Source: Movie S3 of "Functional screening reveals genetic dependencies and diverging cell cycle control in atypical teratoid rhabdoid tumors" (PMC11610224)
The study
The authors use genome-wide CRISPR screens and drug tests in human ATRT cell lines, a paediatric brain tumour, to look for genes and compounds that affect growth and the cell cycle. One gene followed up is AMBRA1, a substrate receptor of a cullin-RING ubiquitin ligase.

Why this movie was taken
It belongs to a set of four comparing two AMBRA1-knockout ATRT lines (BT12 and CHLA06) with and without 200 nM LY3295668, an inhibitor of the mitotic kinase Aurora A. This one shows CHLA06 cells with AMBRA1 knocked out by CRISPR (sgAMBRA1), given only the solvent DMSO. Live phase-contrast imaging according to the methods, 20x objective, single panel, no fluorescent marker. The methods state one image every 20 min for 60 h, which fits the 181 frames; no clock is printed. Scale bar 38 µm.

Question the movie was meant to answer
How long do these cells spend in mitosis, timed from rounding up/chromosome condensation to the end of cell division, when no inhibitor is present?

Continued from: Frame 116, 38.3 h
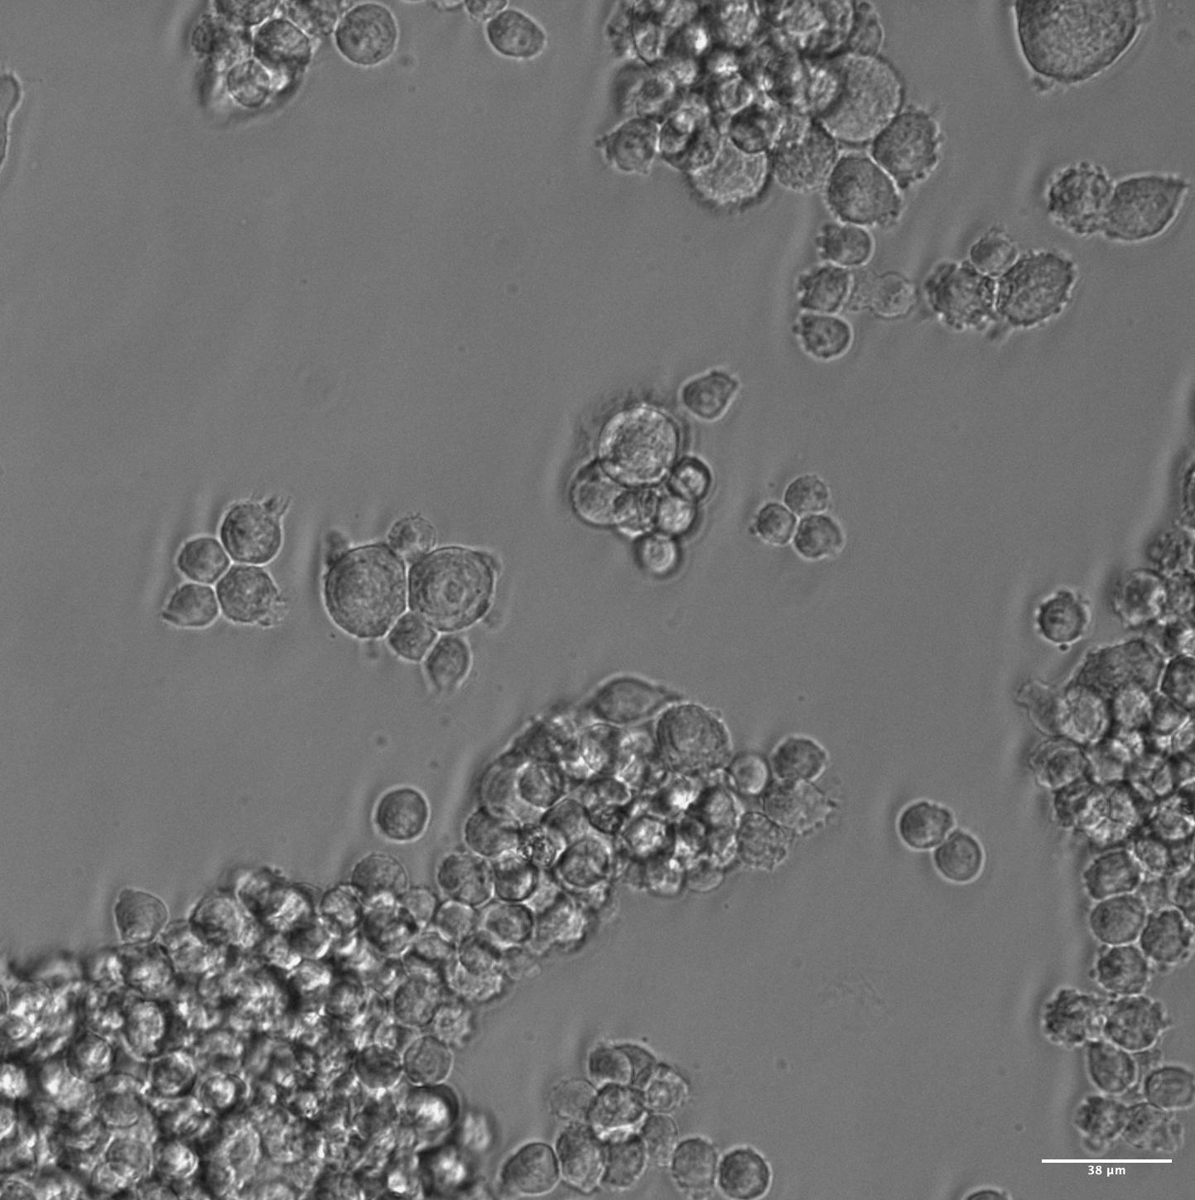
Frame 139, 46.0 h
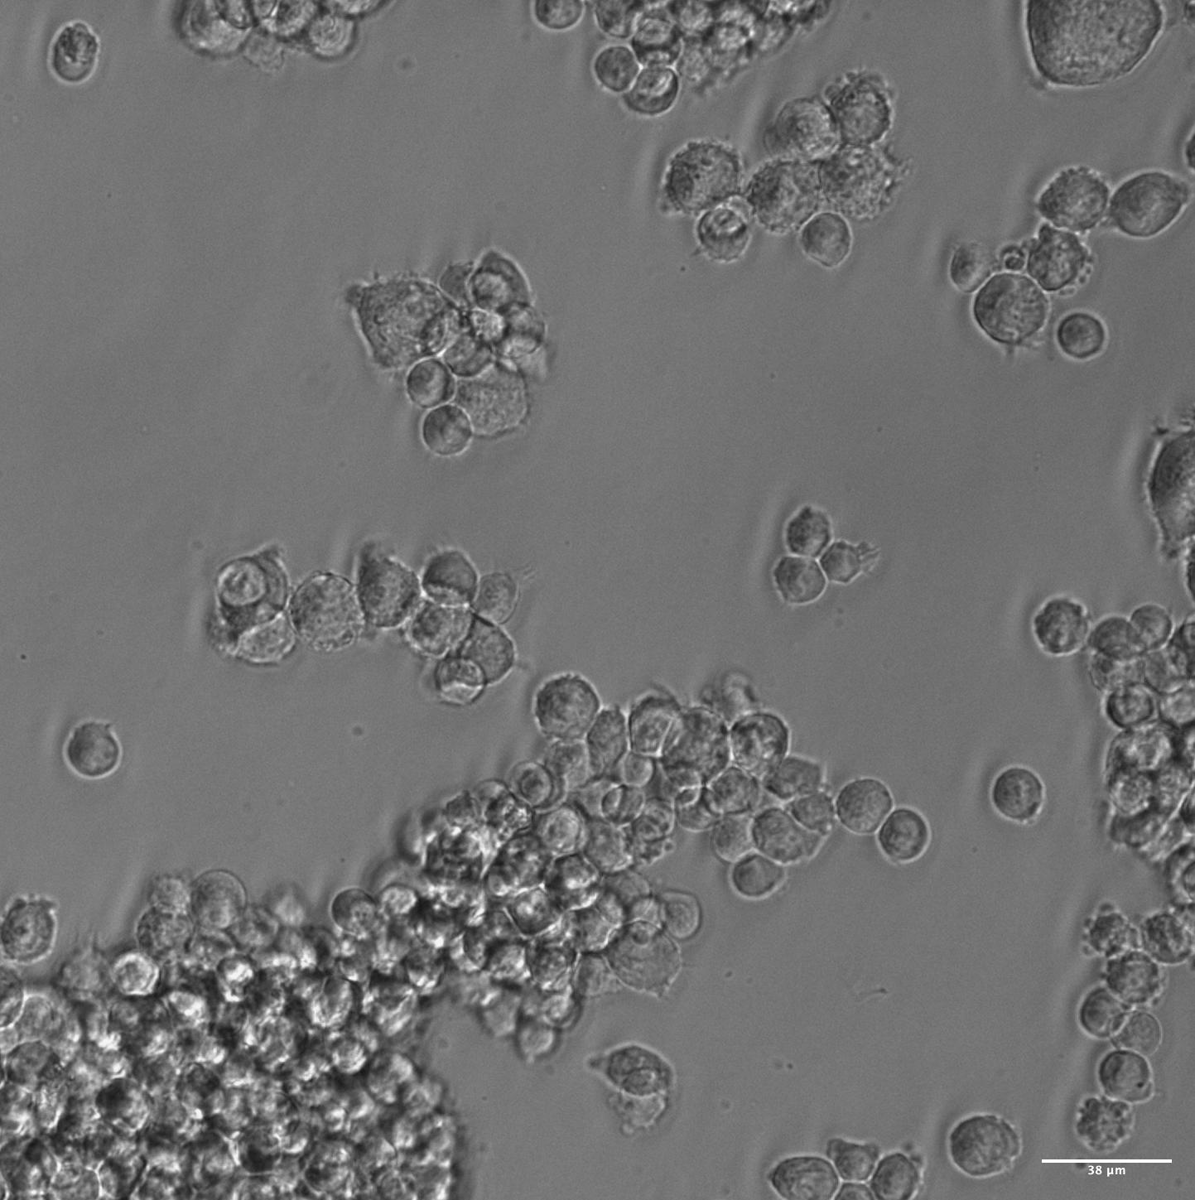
The knockout cells spend this interval rearranging their adhesions, and I can confirm no new mitosis. The isolated trio remains three cells of about 12-16 µm, and one extends fine protrusions, as expected of interphase cells. At the upper right, a giant cell about 39 µm across stays single throughout, so it is probably a long-lived polyploid in interphase.

The probable large daughters change shape, one flattening with a ruffled margin at 39.7 h. Their group then joins the four-cell group on its left. The chain still holds about nine cells at 46.0 h, the starting total, so merging explains it without division. One member appears to enclose a round body, which could be overlap, a vacuole or cell-in-cell engulfment.

The cluster above the chain drifts and partly spreads, and its largest cells become angular. The lower clump fuses with the central strand. Above the lower-left mound, one cell becomes a touching pair by 39.7 h, but a neighbour leaving the mound fits equally well, so no duration can be measured.

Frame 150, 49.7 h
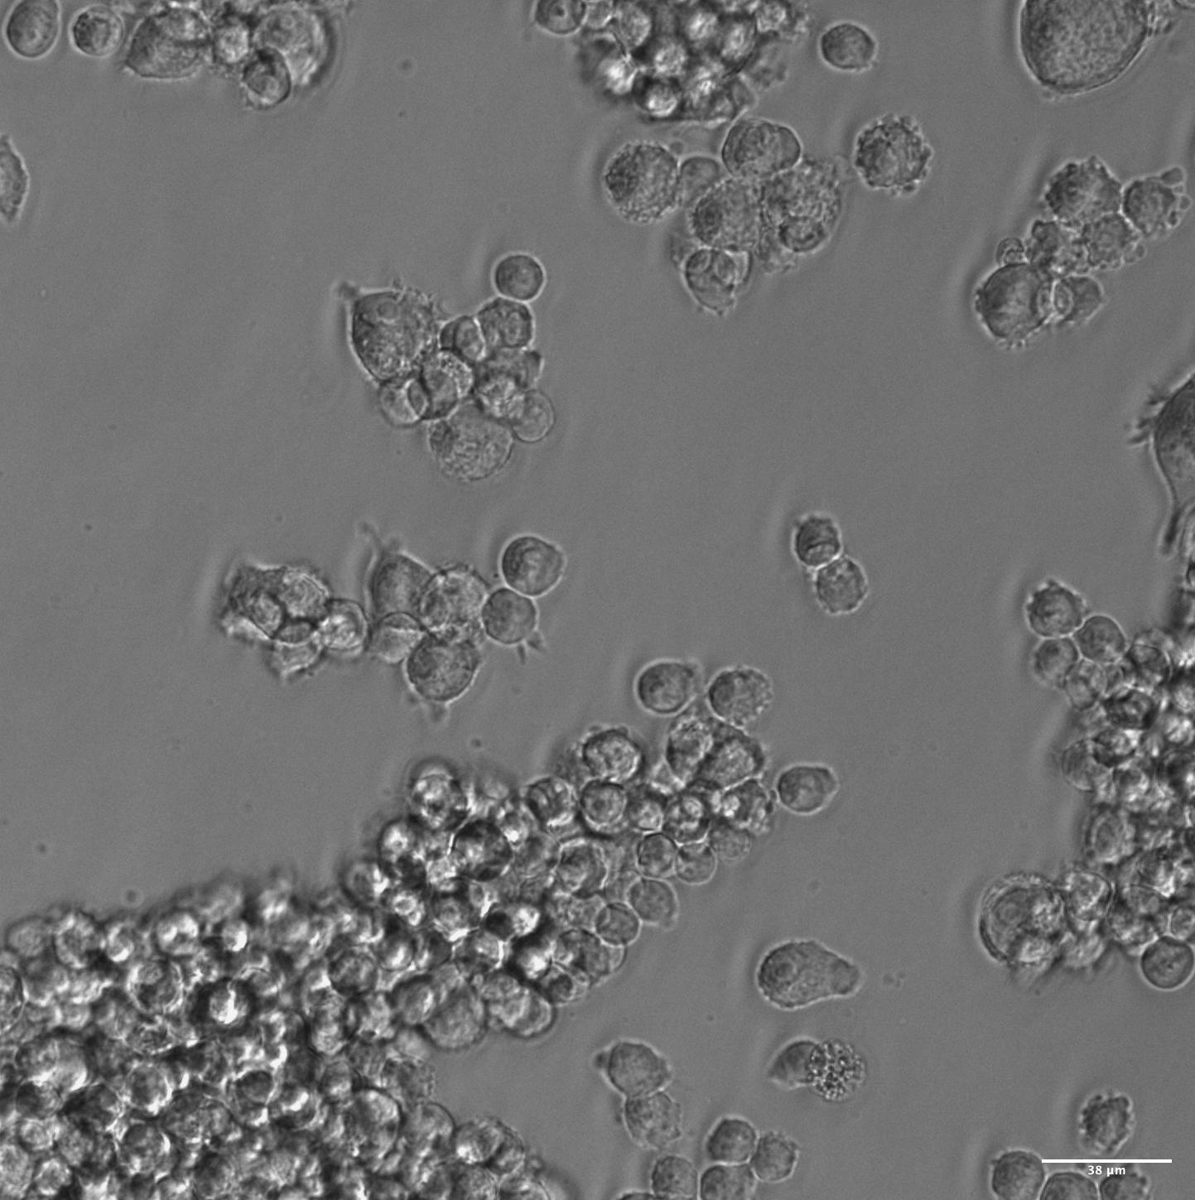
Two knockout cells divide in this interval. The lone cell between the central strand and the right-hand clump, oval at 45.3 h, is already smooth and round, about 15 µm across, at 46.0 h. It is still single at 46.3 h and two touching cells of about 12 µm by 46.7 h, so mitosis took roughly 40-80 minutes if rounding marks entry. At the far right, one of the two sisters born by 22.0 h is single at 48.7 h, lobed at 49.0 h and replaced by two blebbed cells of about 14-15 µm by 49.3 h. The pair stayed in nearly the same place throughout, so this sister probably took about 27 h from birth to division.

Elsewhere, cells exchange partners. The chain splits by 46.7 h, and a round cell loose beneath it at 47.3 h appears to reach the mound by 48.0 h, so most contacts are probably weak. A flattened cell leaves the lower edge of the mound by 47.3 h, then travels as a single pear-shaped cell about 31 µm long, probably by actin-driven migration in interphase. Nearby, a coarsely granular cell about 17 µm across is probably dying.

The isolated trio still shows three cells at 48.7 and 49.3 h; at 49.7 h one partner overlaps another, which may explain a dark band, so I read no mitosis there. The giant upper-right cell remains undivided.

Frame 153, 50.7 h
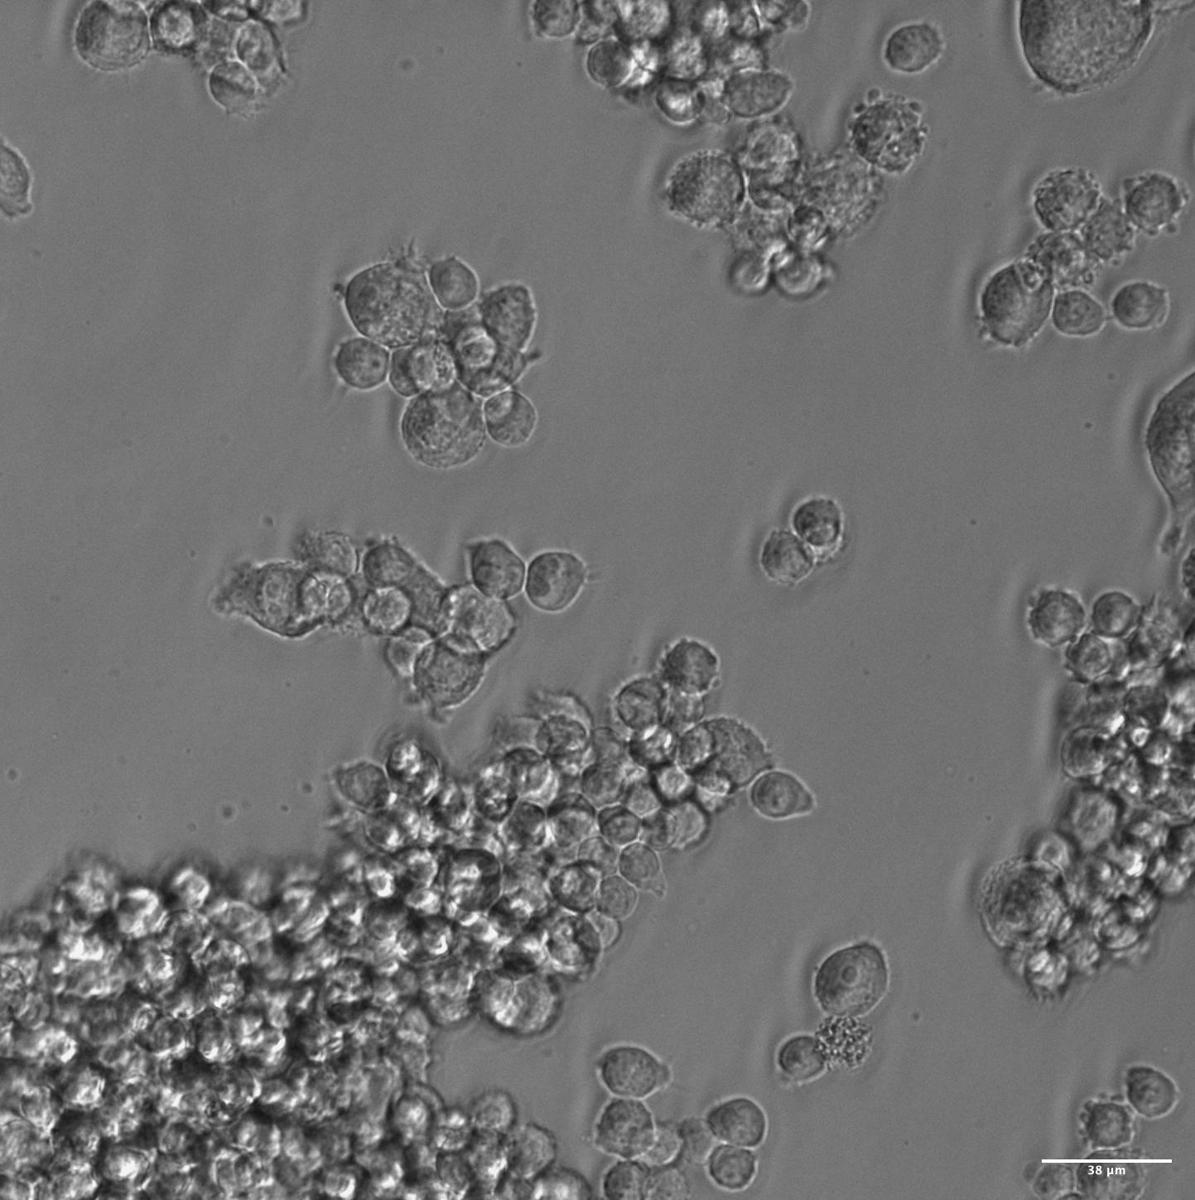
The migrating cell gives up its polarity within an hour but stays in interphase. Below the mound, the pear-shaped cell swings toward the coarsely granular, probably dying cell and touches it by 50.0 h, then shortens into an ovoid of about 22 µm. By 50.7 h a nucleus with a nucleolus-like body is visible. That argues against mitotic entry and suggests its actin-driven front has collapsed, again without division.

Elsewhere cells mainly trade contacts. The nine-cell central cluster opens from an overlapping heap into a rosette, still with about nine members, and the neighbouring chain rejoins by 50.3 h. At the right, a cell emerges beside its partner at similar size, so hidden overlap explains it better than cytokinesis.

The isolated trio stacks further at 50.0 h, so that only two members show clearly, and no member divides; this favours overlap as the source of the earlier dark band. In the upper cluster, small bright cells replace a larger profile by 50.0 h; division is possible, but they are lifted out of focus, so no mitotic duration follows.

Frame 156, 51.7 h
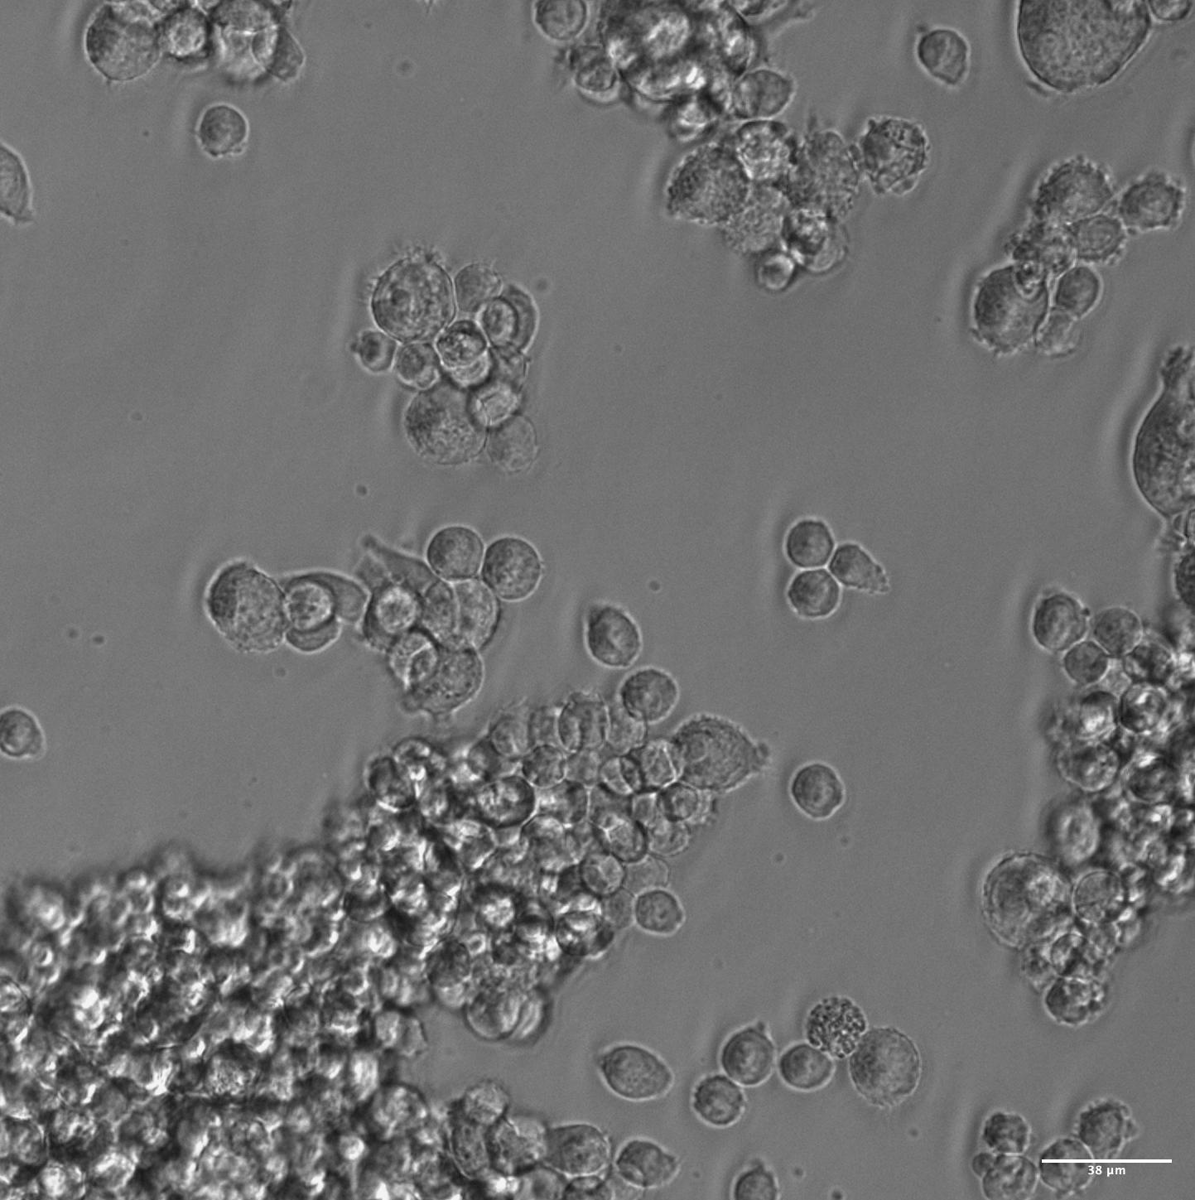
The knockout cells keep loosening and remaking contacts, with no confirmed mitosis. The isolated trio unstacks by 51.3-51.7 h, and all three cells are about 14-15 µm across, too large for one of them to have split while hidden.

Two cells leave the lower mound and another leaves the upper-left clump, consistent with weak adhesion. One, pear-shaped at 50.7 h, is round and free by 51.7 h, so its rounding accompanies detachment.

The former migrating cell slides around the granular cell and rounds to about 22 µm. Its nucleolus is no longer clear, so nuclear breakdown is possible, but a focus change could explain this; it is only a weak candidate for mitotic entry.

In the chain, the leftmost cell retracts its protrusions and rounds. Beside it, two adjacent cells become a round cell framed by a crescent within 20 minutes, which favours overlap over engulfment, usually slower in other cells.

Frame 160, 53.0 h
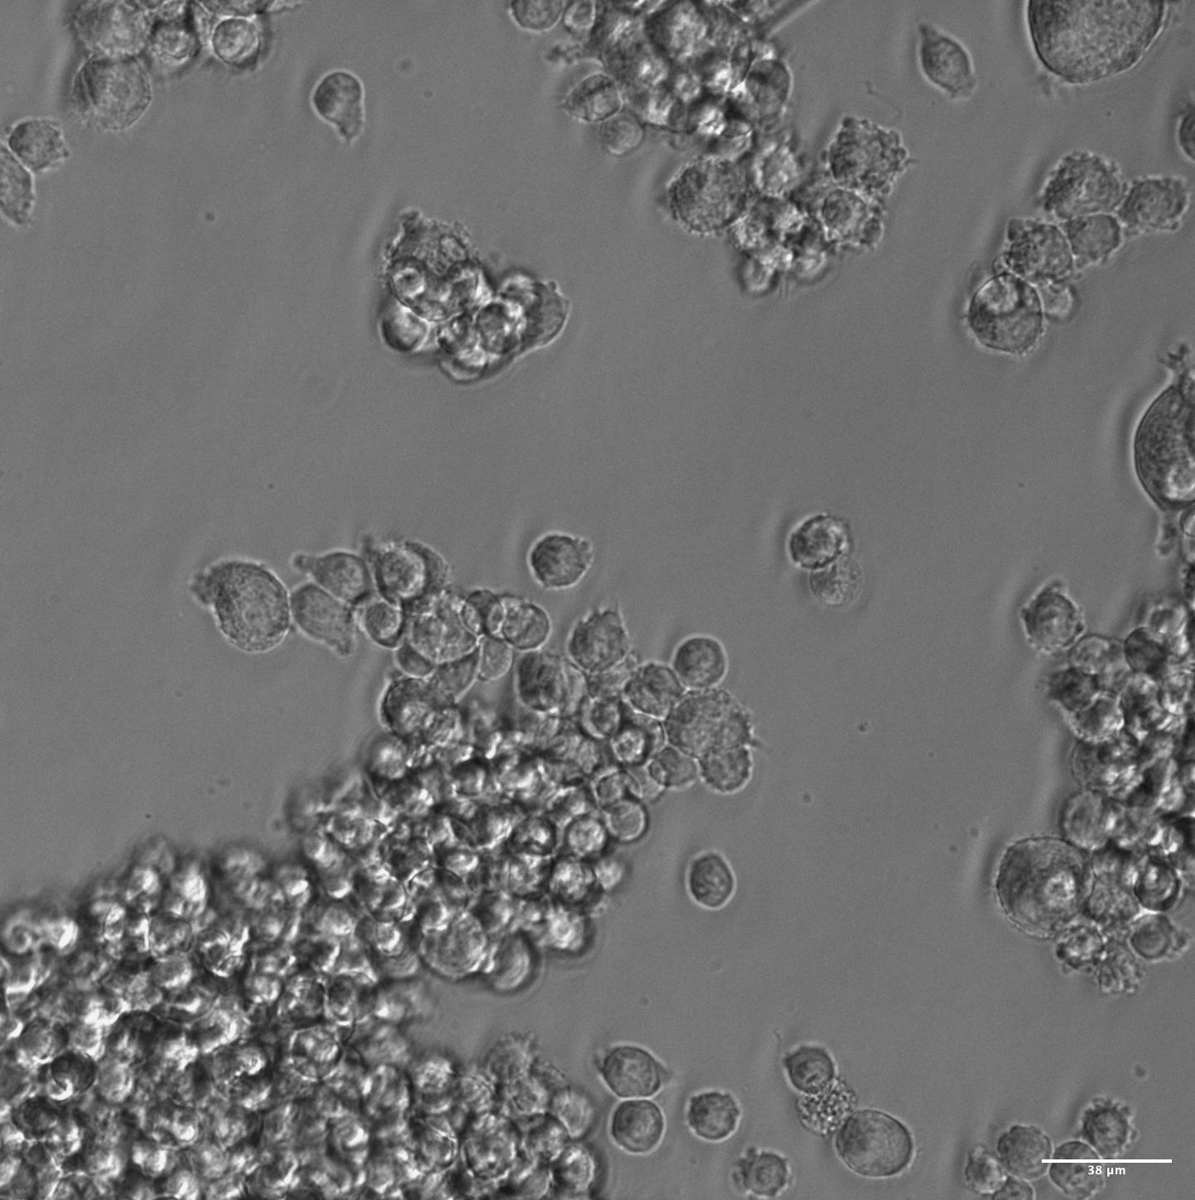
The knockout cells keep remodelling adhesions, with no confirmed mitosis. The chain meets the central mound from about 52.0 h and is joined to it by 53.0 h. One loose cell attaches beside the large ruffled cell at the mound's right edge while another leaves lower down, so contacts still form and break within tens of minutes. The nine-cell rosette is open at 52.7 h but heaped by 53.0 h, probably through weak dish adhesion and cell-cell pulling.

Two rounding candidates weaken. The former migrating cell, still undivided 1.3 h later, is oval again, and the chain's leftmost cell regrows a protrusion, so both are probably in interphase. The crescent and its round partner separate into two cells, supporting overlap over engulfment. The isolated trio alternates between three visible cells and an overlapping pair.

Near the granular cell, a new touching pair forms as a neighbour moves in, not by cytokinesis. No mitotic duration can be measured.

